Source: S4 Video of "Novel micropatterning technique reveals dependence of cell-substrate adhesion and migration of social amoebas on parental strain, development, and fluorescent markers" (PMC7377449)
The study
The authors coat microscope coverglass with a layer of cross-linked polyethylene glycol (PEG) gel, evenly or in stripes, and compare how Dictyostelium cells of two axenic laboratory strains (AX2 and AX4), growing or starved, with or without fluorescent markers, behave on gel and on glass.

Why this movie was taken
It is one of a set on uniformly coated substrates, with no stripes. The cells are wild-type AX4 in the vegetative state: grown in HL5 medium, washed into phosphate buffer, and not put through the 5 h of cAMP pulses used to make developed cells. The gel layer is about 4 µm thick. In these experiments cells were allowed about 10 min to settle after plating. Single greyscale panel without fluorescence; no marker is expressed. The caption mentions no chemoattractant pipette and none is evident in the first and last frames. The printed clock runs from 0 to about 13 min 9 s over 80 frames, about 10 s apart. A scale bar is drawn at lower left; its length is not stated for this movie.

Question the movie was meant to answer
How do vegetative AX4 cells behave on a uniform PEG-gel surface, in attachment, shape and movement?

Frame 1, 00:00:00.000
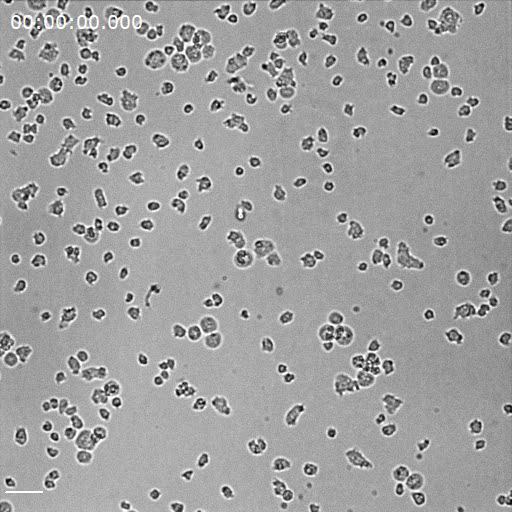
These are vegetative *Dictyostelium* amoebae, solitary feeders that normally crawl by polymerising actin into pseudopods at the front while myosin II contracts the rear. Other work shows that they lack true integrins and hold on through membrane proteins such as SibA, linked to actin through talin, together with less specific surface forces. Cross-linked PEG is hydrated and offers little to bind, so the experiment separates two abilities: making protrusions, and gripping a surface well enough to spread and turn protrusion into travel. No attractant source is evident, so any movement should be largely spontaneous.

About ten minutes or more after plating, most cells are compact, with dark outlines and bright halos suggesting thick, poorly spread bodies. Their cortex is probably active nonetheless: many carry short knobs or pointed projections, and a few larger cells are elongated or ragged-edged. Size varies widely. The largest, granular and vacuole-filled cells are probably multinucleate, as is common in axenic culture when cytokinesis fails. Some cells sit in clumps, perhaps through vegetative cell–cell adhesion or simply chance settling.

A single frame cannot distinguish weakly attached cells from ones merely resting on the gel; coordinated drift versus independent paths will help decide.

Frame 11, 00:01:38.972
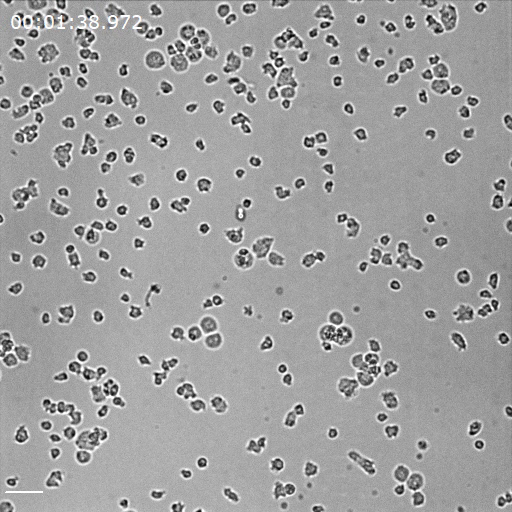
The amoebae are remodelling their cortex vigorously but converting little of that activity into travel. Over 99 s, knobs and pointed projections appear and withdraw at changing sites. A rod-shaped cell shortens into a compact body with a small projection, a large two-lobed cell gathers into one mass, and another large cell stretches out. Probably actin pushes out pseudopods or blebs, and myosin II-driven cortical tension then rounds the cell up again because few protrusions gain a hold; unlabelled images cannot separate these mechanisms.

Most cells remain within about one body width of where they started, and their small shifts point in different directions. That argues against bulk flow carrying the population, but not for firm attachment: settled cells in still fluid could also stay put. Several large, round, vacuole-filled cells barely change outline, so activity varies between cells. The interval is too short to rule out slow crawling, since vegetative cells are modest movers even on glass.

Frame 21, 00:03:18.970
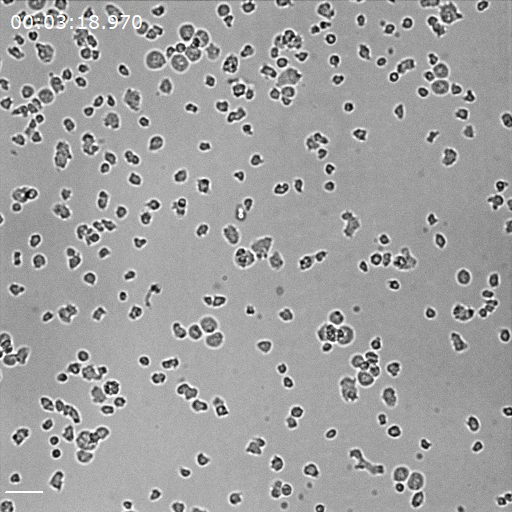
The amoebae keep rebuilding their edges without settling on one stable front, so protrusion still yields little net travel. The clearest case is the long rod-shaped cell near the scattered large cells at lower right: it broadens at both ends, forks at one, and thins in the middle into a dumbbell. Opposing fronts are probably pulling it apart. If it is multinucleate, this could lead to traction-driven cytofission, known in *Dictyostelium*, but no separation is visible. Sustained stretching suggests its ends have some grip, so the gel may weaken adhesion rather than abolish it.

Other large cells send out short projections around much of their perimeter, then become smoother, while a branched cell draws its arms back into a compact mass. Retraction is probably myosin II-driven. Most small cells stay compact and near their starting places, moving in unrelated directions, with a few contacts within clumps rearranging. The round, vacuolated cells remain almost inert.

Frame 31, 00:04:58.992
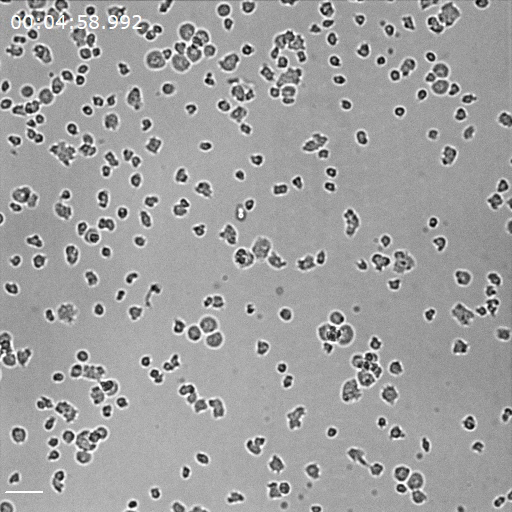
The dumbbell-shaped cell is now close to dividing by traction. Its middle has narrowed to a fine thread joining a broad, ragged lobe to a smaller one, which has withdrawn its fork and rounded up. This strengthens the cytofission reading, though the thread still appears to persist and no nuclei are visible to show whether both parts would be viable. Pulling a bridge this thin probably requires at least one lobe to hold the gel, although cortical contraction may also be narrowing it.

Other large cells show activity without a dominant front. One, on the left side, changes from a smooth-sided oblong to a broad body with knobs on several sides over about a minute, and others become star-shaped. Probably several actin-rich patches compete around a large cortex, so their pulls largely cancel.

Small cells still turn, bud and round up near their starting places, and contacts within groups rearrange. After five minutes, weak conversion of protrusion into travel looks sustained, although the movie alone cannot separate poor grip from the low polarity of vegetative cells.

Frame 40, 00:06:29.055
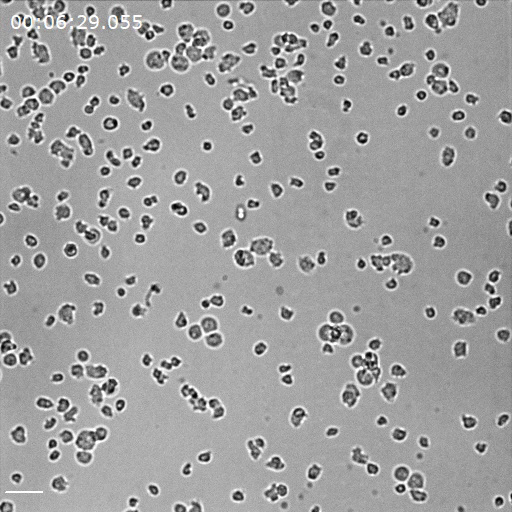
The dumbbell cell loses its visible bridge, probably by traction, but the two parts then close up again. The thread fades at about 5:20, and by 5:29 a gap about half the width of the smaller part separates them. Loss of tension probably let each cortex retract. Both soon put out projections on their facing sides, and by 6:29 the gap has narrowed by about half: the larger part is ragged and lobed, the smaller one compact and dark-rimmed. This could be cytofission, but a strand too fine to resolve may still tether them, and no nuclei are visible.

Elsewhere, stretching is reversible. A cell beside the central large pair extends into a straight rod, then pulls back within about a minute. Near the upper left, a small round cell becomes paler and greyer, then regains a dark edge and bright halo; it may have briefly flattened and rounded up again, although a change in height or focus could look similar.

The larger member of the central pair turns knobbly, so some round cells I called almost inert are only intermittently quiet. Net travel stays small and uncoordinated, consistent with brief, weak holds and unstable polarity.

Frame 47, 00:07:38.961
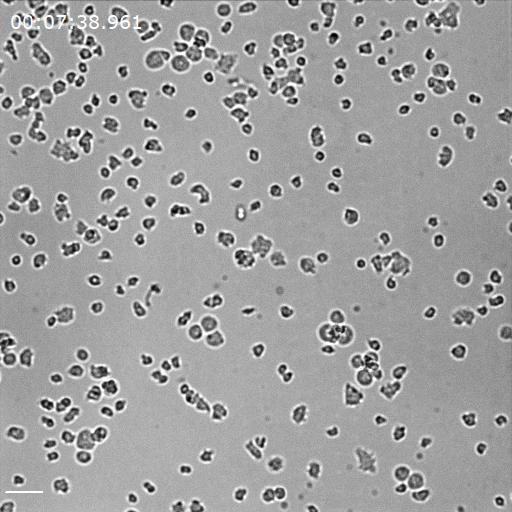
Spreading is now at its clearest, suggesting that some amoebae can grip the gel. Near the round cells at lower right, the two parts of the former dumbbell touch, share one long outline by about 6:59, and then flatten into a broad, pale, ragged-edged sheet over the next 30–40 s. The joint body covers about as much area as the two parts together, so both seem to contribute. An unresolved strand may have drawn them back, or they may have fused or overlapped; a visible gap is therefore weak proof of cytofission. Actin polymerisation around the edge, with adhesion resisting cortical tension, would explain the thinning.

Spreading is not new: the large cell in the left-hand group has been broad and ragged since the start. A large cell below the upper cluster also becomes paler and angular, and a small isolated cell toward the left pales for about half a minute before its dark rim returns.

The small cells as a whole are slightly smoother: about half had indented outlines at the start, and fewer than two-fifths do now, although a small focus change could contribute. Even the spreading cells scarcely travel. Their many competing edges suggest that unstable polarity, as well as weak adhesion, limits migration.

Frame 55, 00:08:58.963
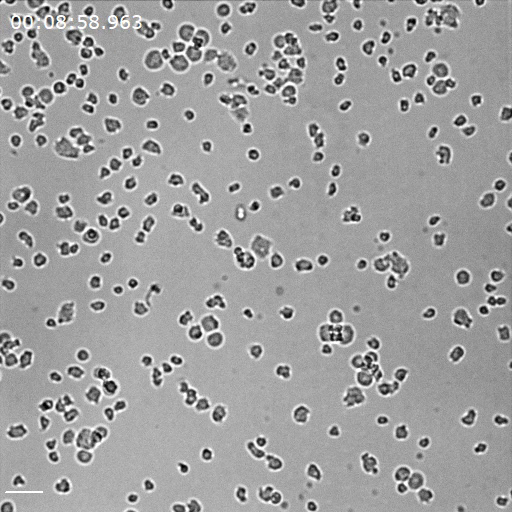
Spreading on the gel is reversible, and different cells do it at different times. The broad, ragged sheet at lower right holds for about half a minute, then draws in its points and becomes a narrow, dark-edged, knobby body in almost the same place. Probably its contacts failed or turned over, letting myosin II-driven cortical tension win over actin-driven spreading. A pale, ragged cell near the right edge also compacts.

Meanwhile, a cell below the upper middle cluster puts out a pale, thin-looking lobe. The large knobby cell at left and the star-shaped central cell merge their projections into smoother, broad outlines without leaving their sites. Filling in between separate protrusions could do this, but so could retraction of the points.

A round cell right of centre breaks into several tight lobes, and an oblong cell above it now looks like two touching bodies; given the earlier ambiguity, I would not call either a division.

Small cells keep turning and budding with little net travel, so grip here appears brief rather than absent.

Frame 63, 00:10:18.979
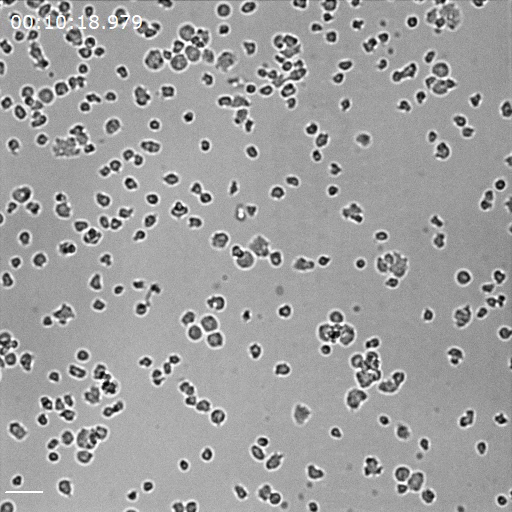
The amoebae still cycle between spreading and rounding at their own sites, and neither state gains ground in this interval. The large cell in the left-hand group, broad and ragged since the start, turns from a smoother outline into an especially pale, pointed sheet, and a round cell in the lower middle loses its dark rim and becomes flat and angular late in the interval. Meanwhile the pale lobe below the upper middle cluster narrows and draws in, and the knobby cell beside the lower-right cluster smooths into an oblong. The lack of shared timing points to each cell's own balance of actin-driven protrusion, contact turnover and cortical tension. The cycle may also be partly intrinsic: loss of the Ras regulator NF1, a mutation carried by axenic strains, makes cells flatten periodically even on glass (PMC4374526).

A slender cell left of centre pinches within about 30 s into two rounded lobes joined at a narrow waist. It has had one outline, often C-shaped, since the start, and its total area does not change as it pinches, so early cytofission is likelier than two cells losing overlap. Conversely, two separate bodies near the upper right now form a dumbbell, so a dumbbell need not mean a dividing cell.

Most cells remain within about a body width of their starting places.

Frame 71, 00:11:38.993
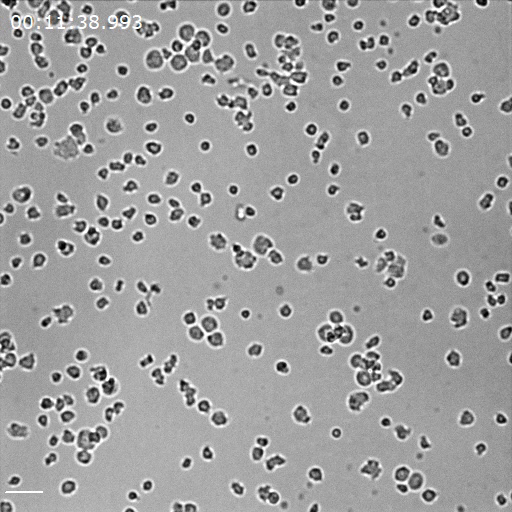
The slender cell left of centre now appears to complete cytofission. Its narrow waist lasts until about 10:50, then a gap opens by about 11:29 and reaches roughly a quarter to a third of a small cell's width. The two parts together match the area of the parent. No nuclei are visible, so I cannot tell division after mitosis from traction tearing a multinucleate cell.

Spreading and rounding continue elsewhere, and the time a cell stays spread varies widely. The sheet in the left-hand group remains pale and ragged through most of this 80 s, so its contacts probably outlast those of the earlier lower-right sheet, whereas the flat, angular lower-middle cell regains its dark rim. In the central group, the star-shaped cell draws in and smooths while two neighbours become knobby.

A smaller cell near the right edge becomes pale and oval late on, as another above it regains a dark rim and halo. Brief flattening is probably not confined to large cells, though height or focus could contribute.

Not every separation is a division: near the slender cell, a lobed body resolves within about 40 s into two touching cells, and its earlier ring-like interior suggests that one had overlain the other.

Net travel remains slight.

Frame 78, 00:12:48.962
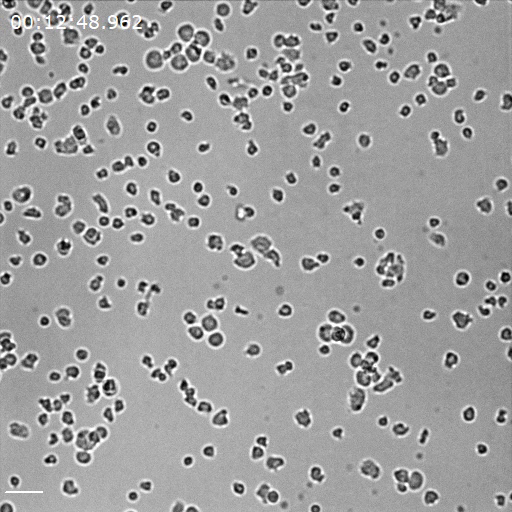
The amoebae end much as they began, cycling between spreading and rounding in place, and even the longest-lived sheet now draws in. The sheet in the left-hand group stays broad for roughly the first 20–30 s, then narrows and its edge darkens, though its centre stays pale. Contacts lasting over a minute are thus still reversible, probably yielding to cortical tension as they turn over. Meanwhile, one cell beside the upper cluster and another near the top right edge become pale and ragged, so spreading has not died out.

The two parts of the split cell left of centre remain apart, and the gap widens to nearly half a small cell's width. That is the movie's best case for cytofission. Below the left-hand group, a compact cell lengthens progressively into a curved rod while its middle barely moves, and two adjacent bodies become one C-shaped outline. One of the large round cells at lower right also loses its round outline, so its quiet state was temporary.

Across nearly 13 minutes, the cells remain active but travel little: the typical tracked cell ends less than one body width from its start, with almost no shared drift. Brief, uneven grip and unstable polarity could both explain this; without the same cells on glass, the movie cannot apportion blame.

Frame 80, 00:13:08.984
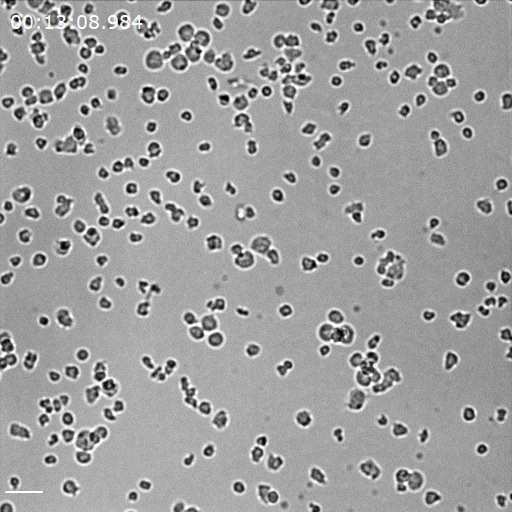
In these last 20 s small cells show the same futile protrusion as the giants, so the large cells' many competing edges cannot be the whole explanation for poor travel. A round cell right of the upper cluster stretches into a spindle pointed at both ends. The smaller part of the split cell left of centre puts out two diverging points, so it has kept a working actin cortex since separating, although this does not show that it carries a nucleus. Neither body advances noticeably. Elsewhere, *Dictyostelium* pseudopods typically grow over roughly 10–20 s, so these are probably single rounds of actin-driven extension.

Retraction continues in parallel. The pale, ragged cell beside the upper cluster regains a firmer rim within about 20 s, a central cell pulls in its tapered tail, and a knobby lower-middle cell rounds up, consistent with cortical tension winning as contacts release. The top-right sheet remains spread.

The curved rod at left develops a waist, but given the earlier ambiguous dumbbells, that need not lead to cytofission.

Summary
Crawling in *Dictyostelium* needs actin-driven protrusion, grip on the surface and contraction of the rear, coordinated by a stable front. Here protrusion and retraction continue throughout while travel stays slight. From 0:00 most amoebae are compact, and knobs and points come and go at shifting sites. Around 3:19–4:59 a long cell at lower right stretches into a dumbbell with a thread-like waist. Its parts separate at about 5:29, close up by 6:29, share one outline by 6:59 and flatten into a ragged sheet by 7:39, which compacts by 8:59. The large cell in the left-hand group is broad from the start, is flattest around 10:19–11:39 and draws in by 12:49. A slender cell left of centre, one body for over ten minutes, pinches at about 9:30, separates by 11:29 and stays in two parts. Others spread and round up out of step to the last frame. Small cells become slightly smoother over the first half. Probably contacts form locally but turn over before one front can dominate, and cortical tension, presumably from myosin II, rounds the cells again. Actin, myosin and contacts are inferred, since nothing is labelled.

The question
Shape is clear: most cells stay rounded or knobby with bright halos, and only a few flatten, reversibly (7:39, 11:39). Movement is also clear: tracked from 0:00 to 13:09, the typical cell ends about 0.8 body widths from its start, about 98% end within two, and they share no drift. Attachment is only inferred, and appears poor. Vegetative AX2 cells on the same kind of gel, in a companion movie, are mostly flat and angular, move nearly three times as far in 100 s, and keep their direction better, assuming the two scale bars mean the same length. So neither the gel nor the vegetative state alone prevents spreading and travel. The strain, or the handling of these cells, probably matters. Developed AX4 cells in another companion movie drift over the gel in clumps; these do not, but still fluid would also leave loose cells in place. Constant protrusion does not prove grip, because amoebae suspended in liquid also extend pseudopods (PMC3212573). Stretching and spreading suggest some local grip. A detachment test, contact imaging and the same cells on glass are needed.

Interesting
1. Flattening is clearest in large cells and can last over a minute; small cells pale only briefly (about 5:29 and 7:19). More contact area or several nuclei might help grip. Loss of NF1 in axenic strains also causes periodic flattening on glass (PMC4374526), so the cycle need not mean failing contacts. Confidence moderate for the size difference, low for its cause. Test: interference reflection microscopy with a nuclear marker, on gel and glass, with and without restored NF1.

2. Two apparent fissions end differently. The dumbbell's parts become one body again, whereas the slender cell's parts stay apart, and the smaller one still makes projections at 13:09. The first may have kept a fine bridge, fused or overlapped; the second may be traction-driven or follow mitosis. Confidence moderate for the second separation, low for rejoining. Test: membrane and nuclear markers with faster three-dimensional imaging.

3. Some large, round, vacuolated cells, such as two of the trio below the middle, stay nearly smooth beside lively neighbours. Others, including one of the lower-right pair, are quiet for minutes and then deform, so inactivity need not mean death. They may be stressed by the move to buffer or temporarily quiescent. Confidence high for the difference, low for its cause. Test: viability dye, F-actin and contractile-vacuole reporters, and return to HL5.

